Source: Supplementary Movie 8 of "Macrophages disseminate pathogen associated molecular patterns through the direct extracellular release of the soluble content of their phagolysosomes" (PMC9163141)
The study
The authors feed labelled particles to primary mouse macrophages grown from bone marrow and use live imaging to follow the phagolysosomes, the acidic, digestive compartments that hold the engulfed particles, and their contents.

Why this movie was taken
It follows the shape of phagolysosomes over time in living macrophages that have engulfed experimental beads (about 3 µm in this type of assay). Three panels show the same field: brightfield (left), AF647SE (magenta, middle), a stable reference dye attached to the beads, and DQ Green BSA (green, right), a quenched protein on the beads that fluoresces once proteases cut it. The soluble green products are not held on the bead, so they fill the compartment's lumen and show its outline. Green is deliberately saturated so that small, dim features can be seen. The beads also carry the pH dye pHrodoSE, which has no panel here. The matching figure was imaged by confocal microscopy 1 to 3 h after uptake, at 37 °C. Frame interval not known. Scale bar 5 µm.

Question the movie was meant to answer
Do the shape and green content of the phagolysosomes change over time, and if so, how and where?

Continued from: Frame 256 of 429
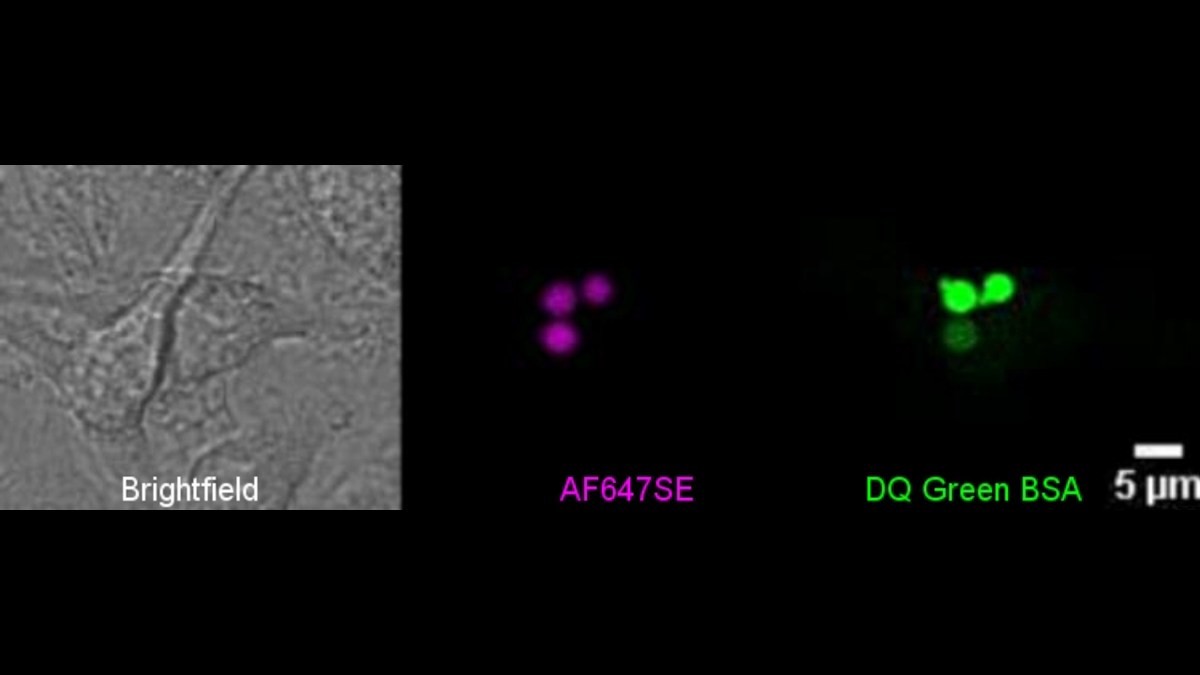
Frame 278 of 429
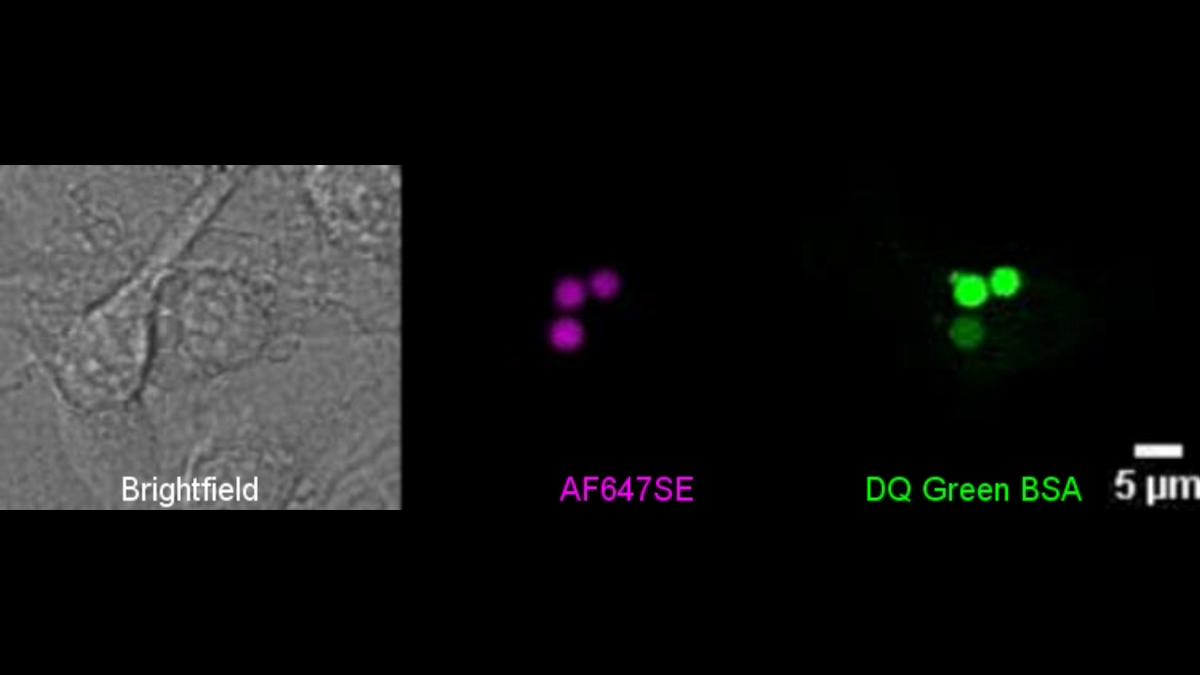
The middle phagolysosome loses its projection and returns to a close-fitting round shape, so its tubulation looks reversible. The neck is gone by frame 263 while the two filled beads stay almost equally far apart. Falling tension between the beads therefore explains it poorly, and recoil after a motor lets go fits better. No vesicle is left in the gap, which favours retraction over fission, although a fragment could have left focus.

The outer phagolysosome keeps its knob, which becomes smaller, dimmer and slightly elongated, with a darker neck by the end. It may be nearing scission, but separation is not resolved.

The emptied bead moves slightly away from the outer one. Its DQ signal becomes a little stronger and more even but remains far below its neighbours', so it has not refilled. A very faint spot beside it is near noise. The cell body rounds again without any recovery of its DQ haze, so cell thickness alone explains the fading poorly.

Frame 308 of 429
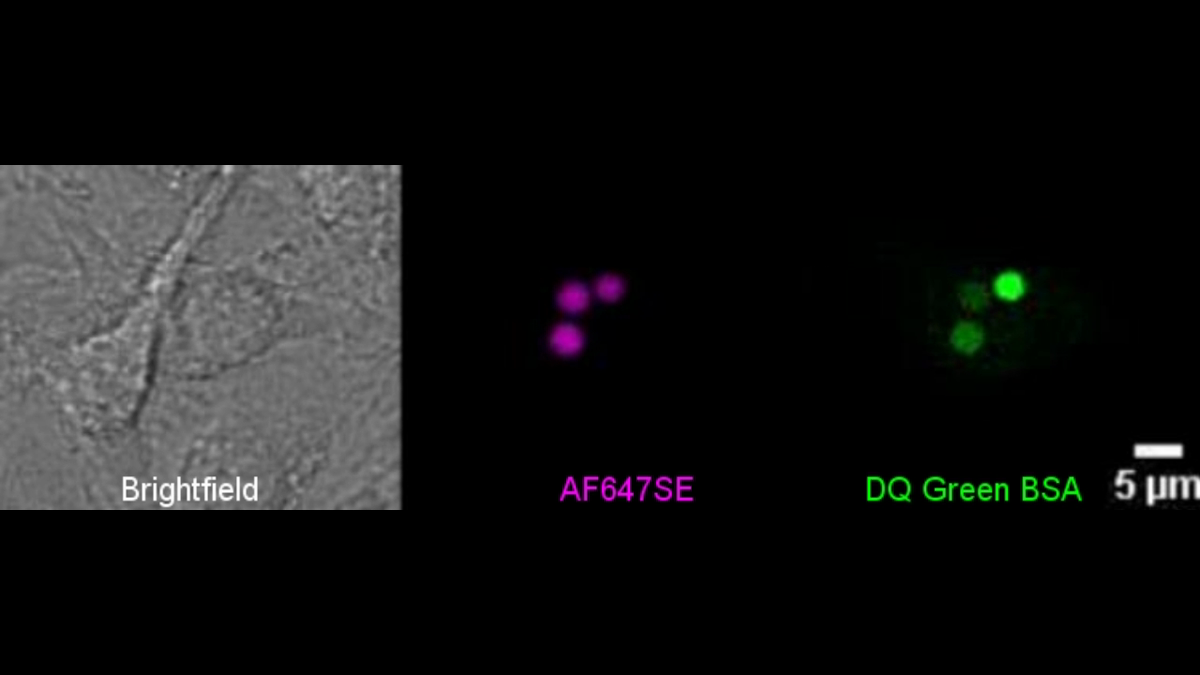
The outer phagolysosome now loses its soluble digestion products, repeating what happened earlier at the end bead. Its DQ signal is saturated at frame 288, far dimmer by 293 and only a faint bead-sized residue by 303 to 308, so the loss again spans about two captured images. Its bead keeps bright AF647SE and the middle phagolysosome keeps saturated DQ signal, so loss of focus or bleaching is unlikely.

The knob fades with it, leaving at most a faint smear at 293. This supports a knob still continuous with the lumen and weakens my suggestion that it was nearing scission. As at the end bead, a bleb was present just before emptying; whether it helps cause the release is not shown. Cell-body haze again does not rise, and no burst of vesicles departs. Release to the outside, as in this study's companion movies, is therefore more likely than leakage into the cytosol, but this movie does not show the opening.

The two phagolysosomes empty at different times, again arguing for separate lumens. The first emptied bead is now brighter in DQ than the second, perhaps because proteolysis continued or its membrane resealed, which this movie cannot distinguish.

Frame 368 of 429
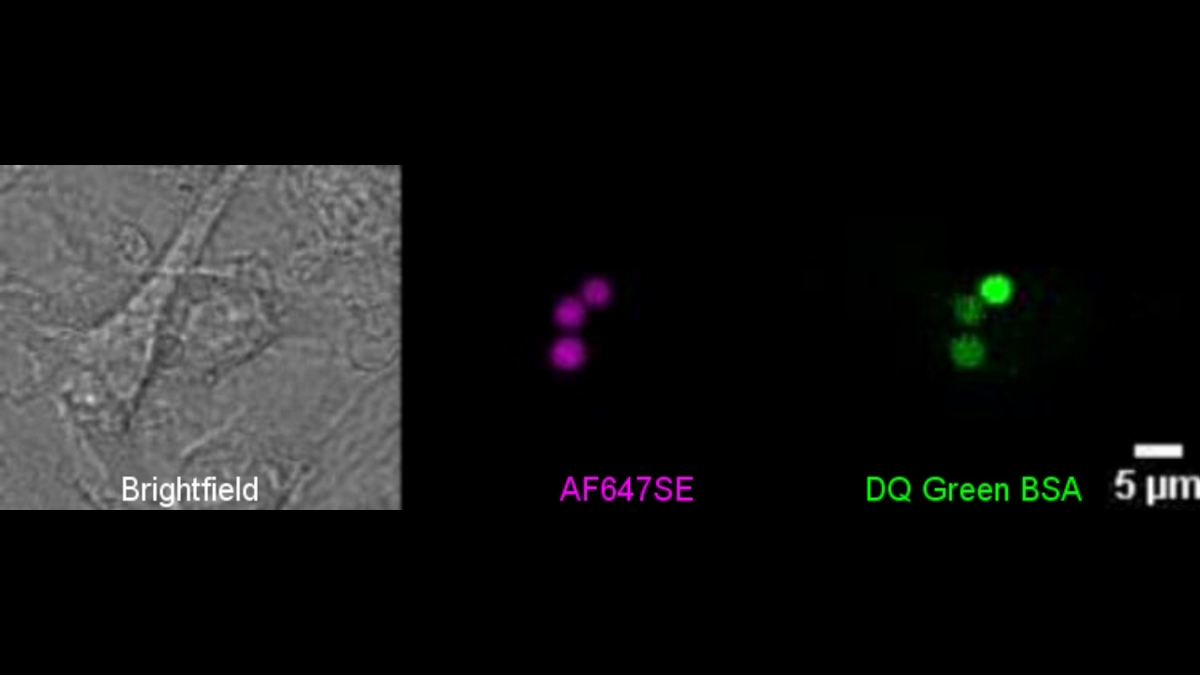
The outer phagolysosome does not refill after emptying, but its DQ signal slowly climbs from a faint residue to nearly the level of the first emptied bead. It stays bead-sized and far below the still-saturated middle phagolysosome, while AF647SE stays bright. Both emptied compartments have now shown the same sequence, an abrupt loss and then a partial rise. Renewed cleavage of bead-bound BSA in a resealed compartment would explain it. In a companion movie with a pH panel, two neighbouring phagolysosomes lost their product and acidity together, and their later DQ rise accompanied returning acidity. Leftover proteases or focus may also contribute.

The row straightens and bends again: the filled and outer beads part to about 4.5 µm between centres, then come to about 3.7, so their DQ outlines touch. The outer bead's rise is gradual and starts before this closest contact, which argues against sudden lumen mixing, though slow transfer or glow from its saturated neighbour remains possible.

The middle phagolysosome stays round without a new bud. Tubules on the emptied compartments could persist unseen, because the soluble product that marked them is gone.

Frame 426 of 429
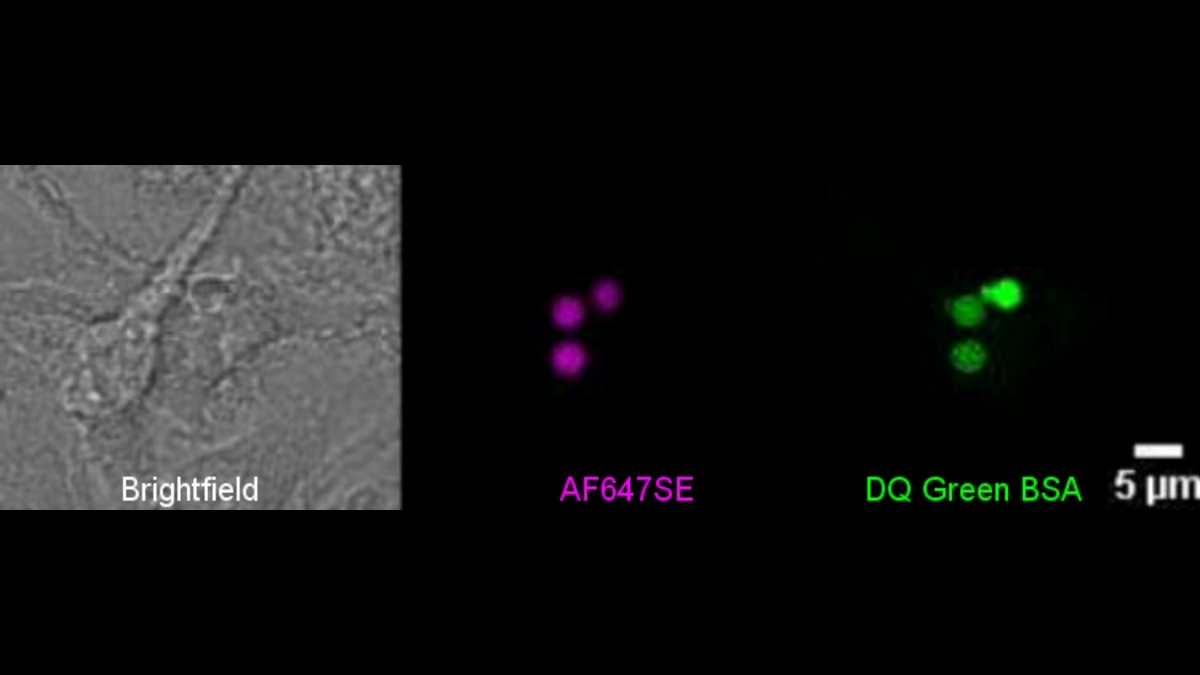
The one phagolysosome still full of soluble product, around the middle bead, starts budding again, so its remodelling is recurrent. It is round until about frame 387. A small bump appears by 397, becomes a broad lobe by 407 and then narrows at its base into a knob about 1 µm long, without AF647SE. The bump begins before the filled and outer beads clearly part (about 3.6 to 4.6 µm between centres), and it points past the outer bead's edge rather than at its centre. Motor pulling or membrane sorting therefore explains its start better than stretching between beads, though separation may lengthen it. The knob remains joined, so fission is not shown.

The outer bead's DQ signal now matches or slightly exceeds that of the first emptied bead, still below saturation. A faint DQ smudge without AF647SE persists just off its far side from about frame 383, brighter than the surroundings. It could be a bleb of soluble product in a resealed lumen, or a vesicle resting there.

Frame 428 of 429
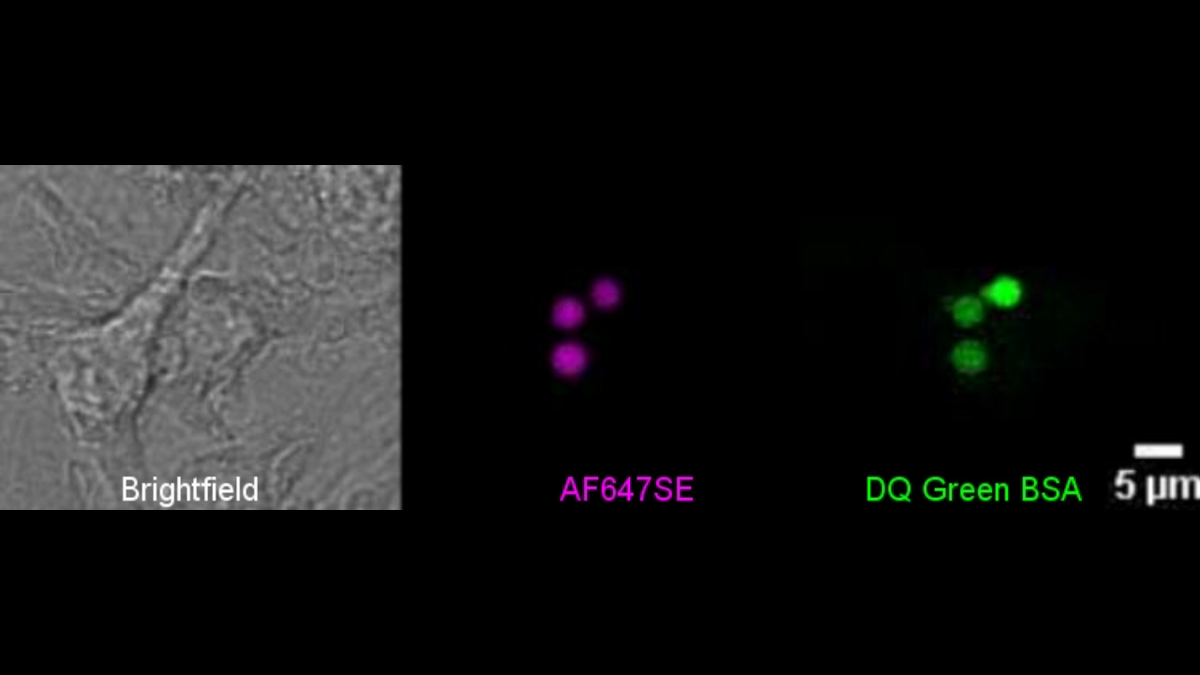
The middle phagolysosome keeps its bud joined, but between two successive captured images the bud's swollen tip collapses into a dimmer taper that still reaches about as far, roughly 1 µm beyond the bead. The distance to the outer bead stays near 4.7 µm, so stretching between beads does not explain the change. Soluble cleaved BSA may be flowing back as the tip narrows, as at the start of a retraction. A tip vesicle could instead have pinched off and left the focal plane, but none is visible nearby. Brightfield texture also changes, so focus may contribute, although the bead's own DQ signal stays saturated.

The two emptied phagolysosomes keep similar, bead-sized DQ signals without refilling. The faint smudge on the outer bead's far side persists, so it is probably a real bleb or vesicle. The movie therefore ends with reversible budding on the filled compartment and two separate, abrupt losses of soluble product, each preceded by a bleb; the opening itself is not seen.

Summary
Macrophage phagolysosomes digest bead-bound BSA, and the cut DQ fragments fill and outline the lumen. Three DQ-filled phagolysosomes, apparently in one cell, begin in a row (frame 1) and fold into a tight cluster by frame 91, keeping separate lumens. Small DQ-positive blebs, short tubules or tethered vesicles without AF647SE recur at their edges, perhaps pulled out by microtubule motors. Two phagolysosomes abruptly lose soluble product while AF647SE stays bright: the end one at frames 128–143 and the outer one at 288–308. Each carries a bleb in the image before it empties, and the bleb fades with it. Release to the outside is likelier than leakage into the cytosol, because cell-body haze does not rise at either loss and companion movies of this study show exchange with the outside. Neither refills, although their bead-sized DQ signal partly rises afterwards. The middle phagolysosome stays saturated throughout; it extends a neck by 256, rounds up by 263 and buds again from 397. The file holds 58 captured images, each repeated for 7–8 frames. Their interval is not given, so rates cannot be stated.

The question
Largely answered. Phagolysosome shape clearly changes: DQ-positive projections form, move and disappear at the edges of the compartments (frames 46–121, 211–278, 397–428). Retraction is best supported at 256–263. Fission is only suggested at 191–196, because a punctum already stood apart before that contact. DQ content also clearly changes, with sudden, separate losses within about two captured images each, while AF647SE and the neighbours' DQ signal persist. A bleb precedes both losses, but the middle phagolysosome blebs without emptying, so a bleb alone does not predict release within this movie. The movie does not show the opening or where the product goes; haze fades steadily throughout. Saturation hides gradual loss through tubules or vesicles.

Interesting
First, neighbouring phagolysosomes in one cluster empty at different times, each with a bleb beforehand, which suggests that each compartment is triggered on its own. A companion movie also shows neighbours emptying one after another. I am confident the losses are separate and moderately confident the product leaves the cell. An impermeable dye in the medium, galectin-3 and a cytosolic reporter, imaged together, would distinguish opening to the outside from cytosolic leakage.

Second, both emptied beads regain some DQ signal (roughly frames 181–308 and 331–426), and a faint bleb-like smudge persists beside the outer one from about 383. In the companion movie with a pH panel, such a rise accompanied returning acidity in two phagolysosomes, so resealing and renewed proteolysis are plausible. I am fairly sure of the rise and moderately sure of this cause. Following pHrodo here, with and without cathepsin inhibitors after emptying, would test it.

Third, the filled phagolysosome's bud retracts and later re-forms without matching changes in bead spacing, suggesting active pulling or membrane sorting rather than stretching. My confidence is moderate. Unsaturated volumetric imaging with a membrane marker, with and without nocodazole or kinesin inhibition, would test it.

